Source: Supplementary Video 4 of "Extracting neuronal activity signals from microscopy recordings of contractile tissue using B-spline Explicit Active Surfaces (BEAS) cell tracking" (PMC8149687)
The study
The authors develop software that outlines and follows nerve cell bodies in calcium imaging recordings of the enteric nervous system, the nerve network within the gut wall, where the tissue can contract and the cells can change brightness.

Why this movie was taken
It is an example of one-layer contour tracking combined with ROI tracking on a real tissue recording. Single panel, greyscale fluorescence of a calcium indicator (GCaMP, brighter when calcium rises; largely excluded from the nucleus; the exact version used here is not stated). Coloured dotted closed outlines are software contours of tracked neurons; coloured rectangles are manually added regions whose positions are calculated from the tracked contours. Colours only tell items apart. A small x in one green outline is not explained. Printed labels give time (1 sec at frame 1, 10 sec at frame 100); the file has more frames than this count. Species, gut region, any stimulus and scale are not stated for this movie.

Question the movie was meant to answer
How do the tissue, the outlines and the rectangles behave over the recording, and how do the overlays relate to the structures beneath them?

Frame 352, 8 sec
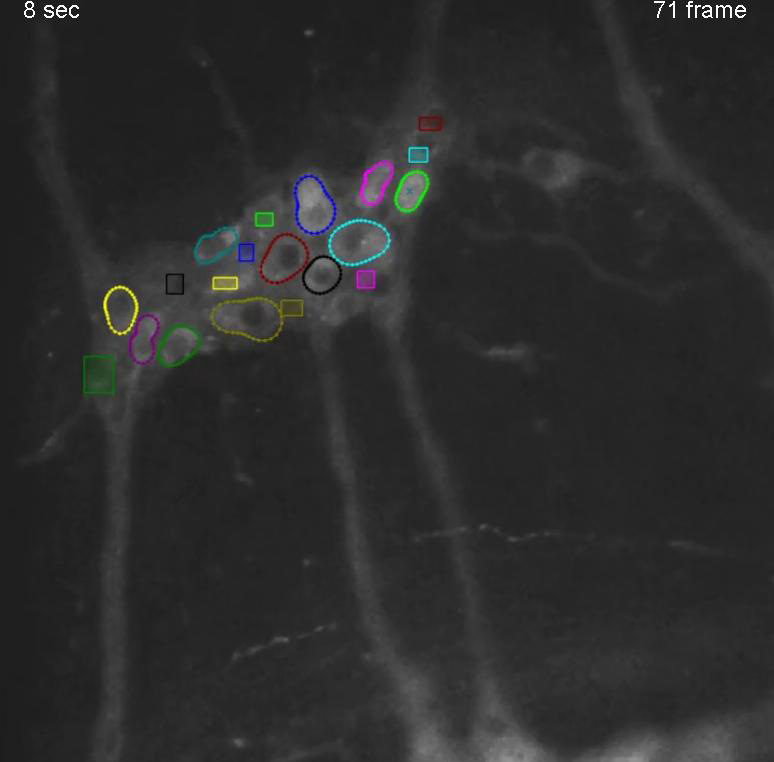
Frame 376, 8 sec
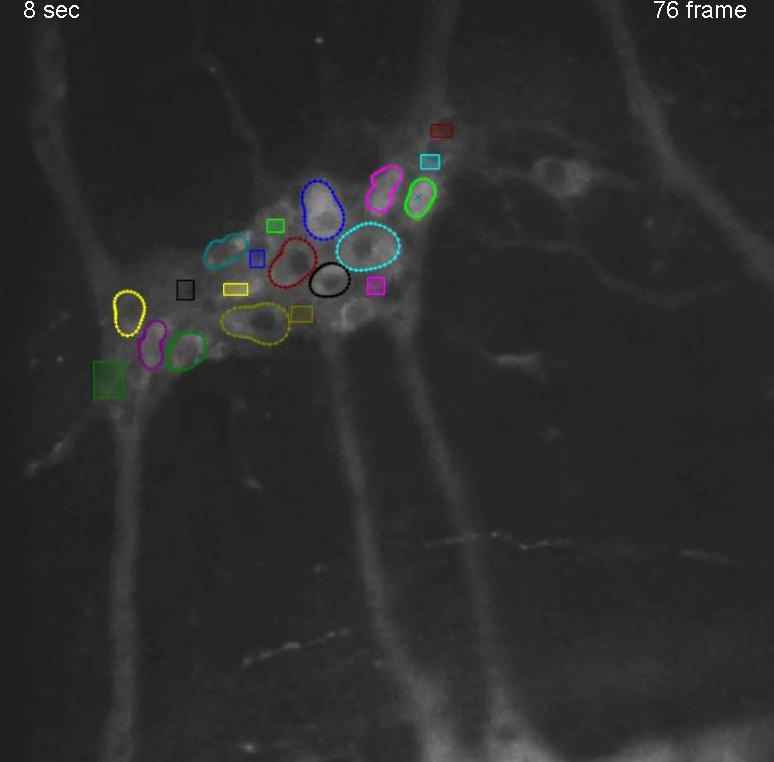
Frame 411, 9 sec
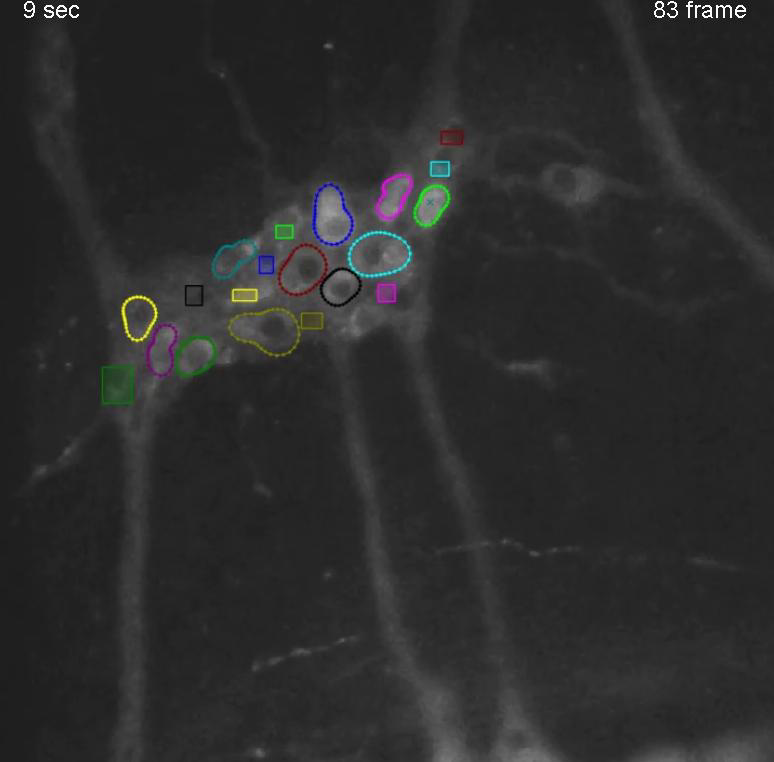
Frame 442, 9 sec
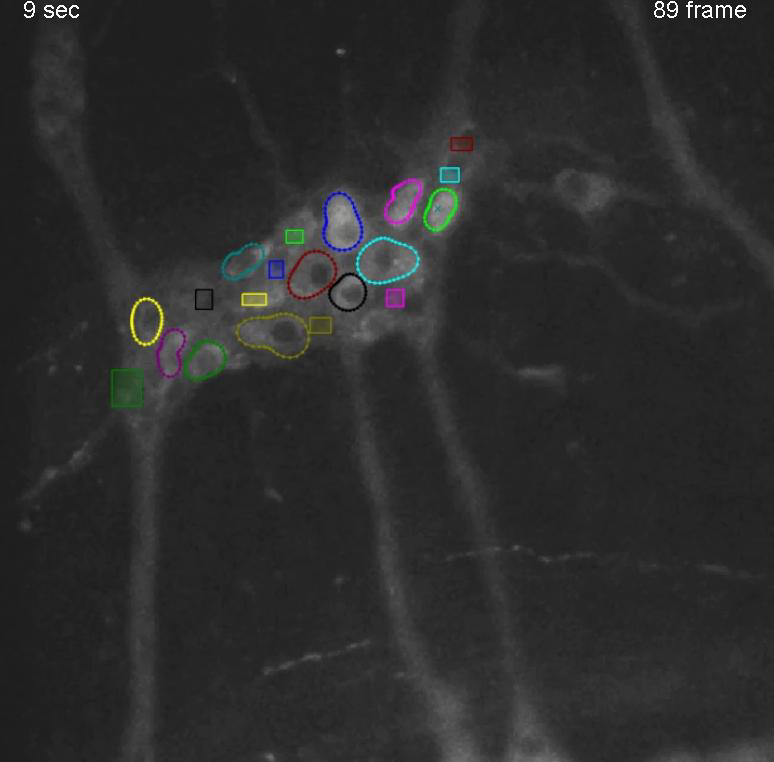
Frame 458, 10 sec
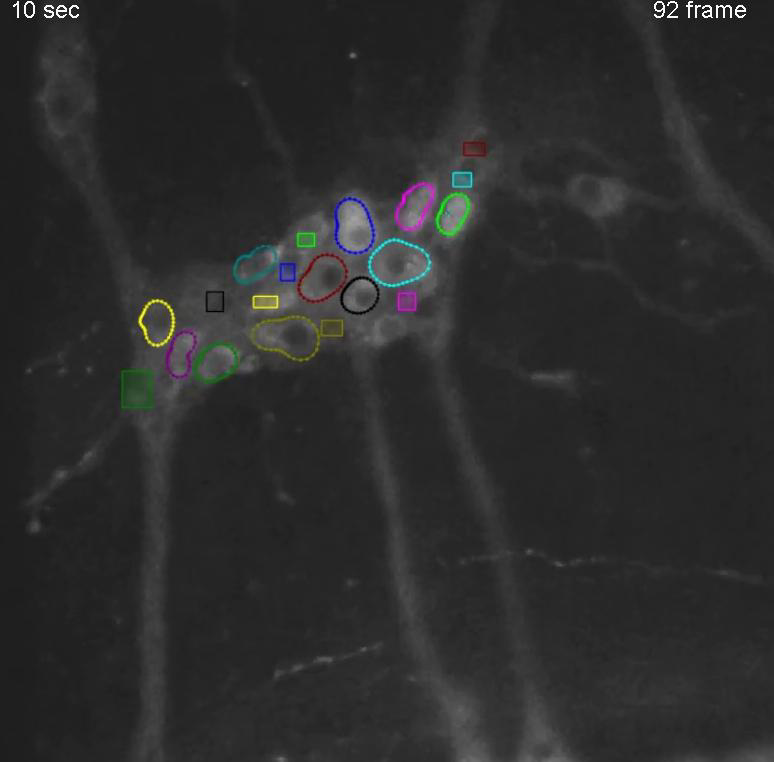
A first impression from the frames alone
The only clear calcium transient is in an untracked cell and starts about a second after the wall reverses. The frames show a faint GCaMP ring around a dark centre throughout the outward trip. It then brightens as a whole within about half a second, near 7 sec, and fades over seconds. Neighbouring somata, bundles and the isolated soma do not brighten comparably. A fast rise with a slow decay in one cell fits calcium entry better than focus or position. In mouse gut a minority of myenteric neurons are known to respond to ganglion deformation. The timing suggests, as a guess, a response to release or reversal of strain. Synaptic input, spontaneous firing or a glial event are equally open because there is only one event.

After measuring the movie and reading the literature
One gut nerve cell brightens during tissue movement
As a piece of moving gut wall swings back, one small nerve-like cell that the software was not following brightens by about 40% within half a second on the movie's clock and stays bright to the end, which fits a real calcium signal but does not show that movement triggered it.

What would be needed to say that movement caused this event (repeat cycles, controlled stretch, blockers, a second label) is not in the movie. What is seen is one abrupt brightening in one untracked cell, during one excursion.

The movie shows a gut ganglion carried up and left by the wall and then partly back. At its lower edge, between the roots of two nerve bundles, sits a small soma that the software does not follow. In Figure 1C the same ganglion appears more sharply, and this cell is a ring around a dark nucleus, like its neuronal neighbours.

Its brightness is level over printed frames 61-70, jumps at 71 and is about 40% higher by 75-80. The rise fills the cell outline and almost nothing beside it changes. None of the 11 contoured somata does the same; they drift up 1-14%. At nearby positions on the outward trip the cell was about a third dimmer, while adjacent tissue matched within 7%. Sharpness inside the cell did not change, whereas deliberately blurring the images lowered sharpness clearly and brightness hardly at all. Calcium is therefore a better explanation than illumination or focus. Slightly against it, nucleus and cytoplasm rise together.

Three parts of the first reading need correction. The signal does not fade: it dips by about a tenth and is back near its peak at the end, 37% above the pre-event level. It was not uniformly faint before, since it declined from a brighter start along with other cells. It is also not alone: a second patch including an uncontoured soma begins a slower ramp at about the same time and ends 63% up.

The link to movement is weak. The wall reverses vertically at printed frame 50, horizontally at 62, and is slowest at 60. The rise comes 0.9-2.1 clock seconds later, when speed is again ordinary, and no strain feature marks the moment, although my strain estimate is coarse. The clock may also be off: the supplement lists one-layer recordings at 2 or 5 Hz, including spontaneous activity with movement, but none at 10 Hz.

Nor would either reading be new. Delayed and transient single-neuron calcium responses are catalogued in moving mouse colon, and mouse myenteric neurons fire on unloading as on loading. The source paper shows single-neuron transients, but none of its seven figures plots this one. What remains is modest: the sharpest cellular event found in this demonstration lies in a cell given neither contour nor rectangle.

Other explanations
1. Single-cell depth or focus change: about 5%. For: shared ganglion brightness varies with position; nucleus/ring rises slightly. Against: the within-cell sharpness test and its blur control, onset in about 5 frames, matched-position hysteresis.

Triggers, given a real calcium rise; none was tested:
2. Release or reversal of strain: about 10%. For: mouse mechanosensitive neurons fire on unloading as well as loading. Against: onset lags reversal by 0.9-2.1 s; speed, crude area strain (within 1%) and shear show nothing distinctive at onset; no response on the equally fast outward trip; n = 1. RAMEN last spikes come about 1.07 s (median) after deformation begins, so a late, sustained rise fits poorly.
3. Spontaneous, synaptic or motor-circuit activity: about 80%. For: delayed and transient responders are described in moving mouse colon. Against: no direct test here.
4. Glial event: about 10%. For: Wnt1 lines label glia too. Against: neuron-like soma.

5. Injected artificial peak: about 3%. For: the authors planted model peaks in real recordings. Against: they planted them in multiple tracked cells; here the cell is untracked and 0 of 11 contoured somata step with it.

6. Bleaching, encoding or overlay artefact: below 2%. Bleaching only lowers signal, there is no overlay on the cell, and the adjacent reference is flat at that moment.

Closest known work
Nearest: PMC11937701 (opened). Same: calcium imaging of single myenteric neurons during real colon movement with motion correction. Some neurons start just after the local contractile movement, and a 'transient' subtype (14.6%) is unitary and often late. Differs: many cells, cholinergic or nitrergic identity known, whole neurogenic contractions. Left as new here: only this one example, seen about a second into a return stroke.

PMC3388088 (opened). Same: mouse myenteric neurons responding to ganglion deformation, with equal spike frequency on loading and unloading (20 neurons). This already covers a release response. Differs: von Frey probing, voltage dye, synaptic blockade.

PMC4639702 (opened). Same: Wnt1-GCaMP3 neurons and glia with motion tracking in intact mouse colon, with activity clustered seconds after contraction onset or after the end of elongation. Differs: 15 tracked cells, defined stimuli.

PMC11363105 (opened). Same: mouse ENS GCaMP6f calcium rise on mechanical compression, TTX-resistant, extended to adult colon. Differs: pinch.

PMC4569744 and PMC4630284 (not opened, abstracts only): mechanosensitive guinea pig and human neurons.

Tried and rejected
- Fixed illumination: rejected by comparing nearest outward and return positions. 
- General focus change: rejected by edge sharpness of border and bundles. 
- Focus change of this cell alone: made unlikely by unchanged gradient in the cell, with deliberate blur as a positive control. 
- Uniqueness: the step scan recovered the target and found a second patch, so 'only' was rejected. Pixels under overlays could not be scanned; the 11 contoured somata were instead measured as discs, which may include some contour pixels. 
- Local strain as trigger: a quadratic displacement fit showed no sharp feature at onset, but its residuals of about 1-2 px make it insensitive to cell-scale strain. 
- Repeats elsewhere: Videos 2 and 3 opened, no matching field. 
- Cannot be run here: second label, repeat cycles, blockade, controlled stretch, cell-type staining. 
- A check failed on memory and gave no data.

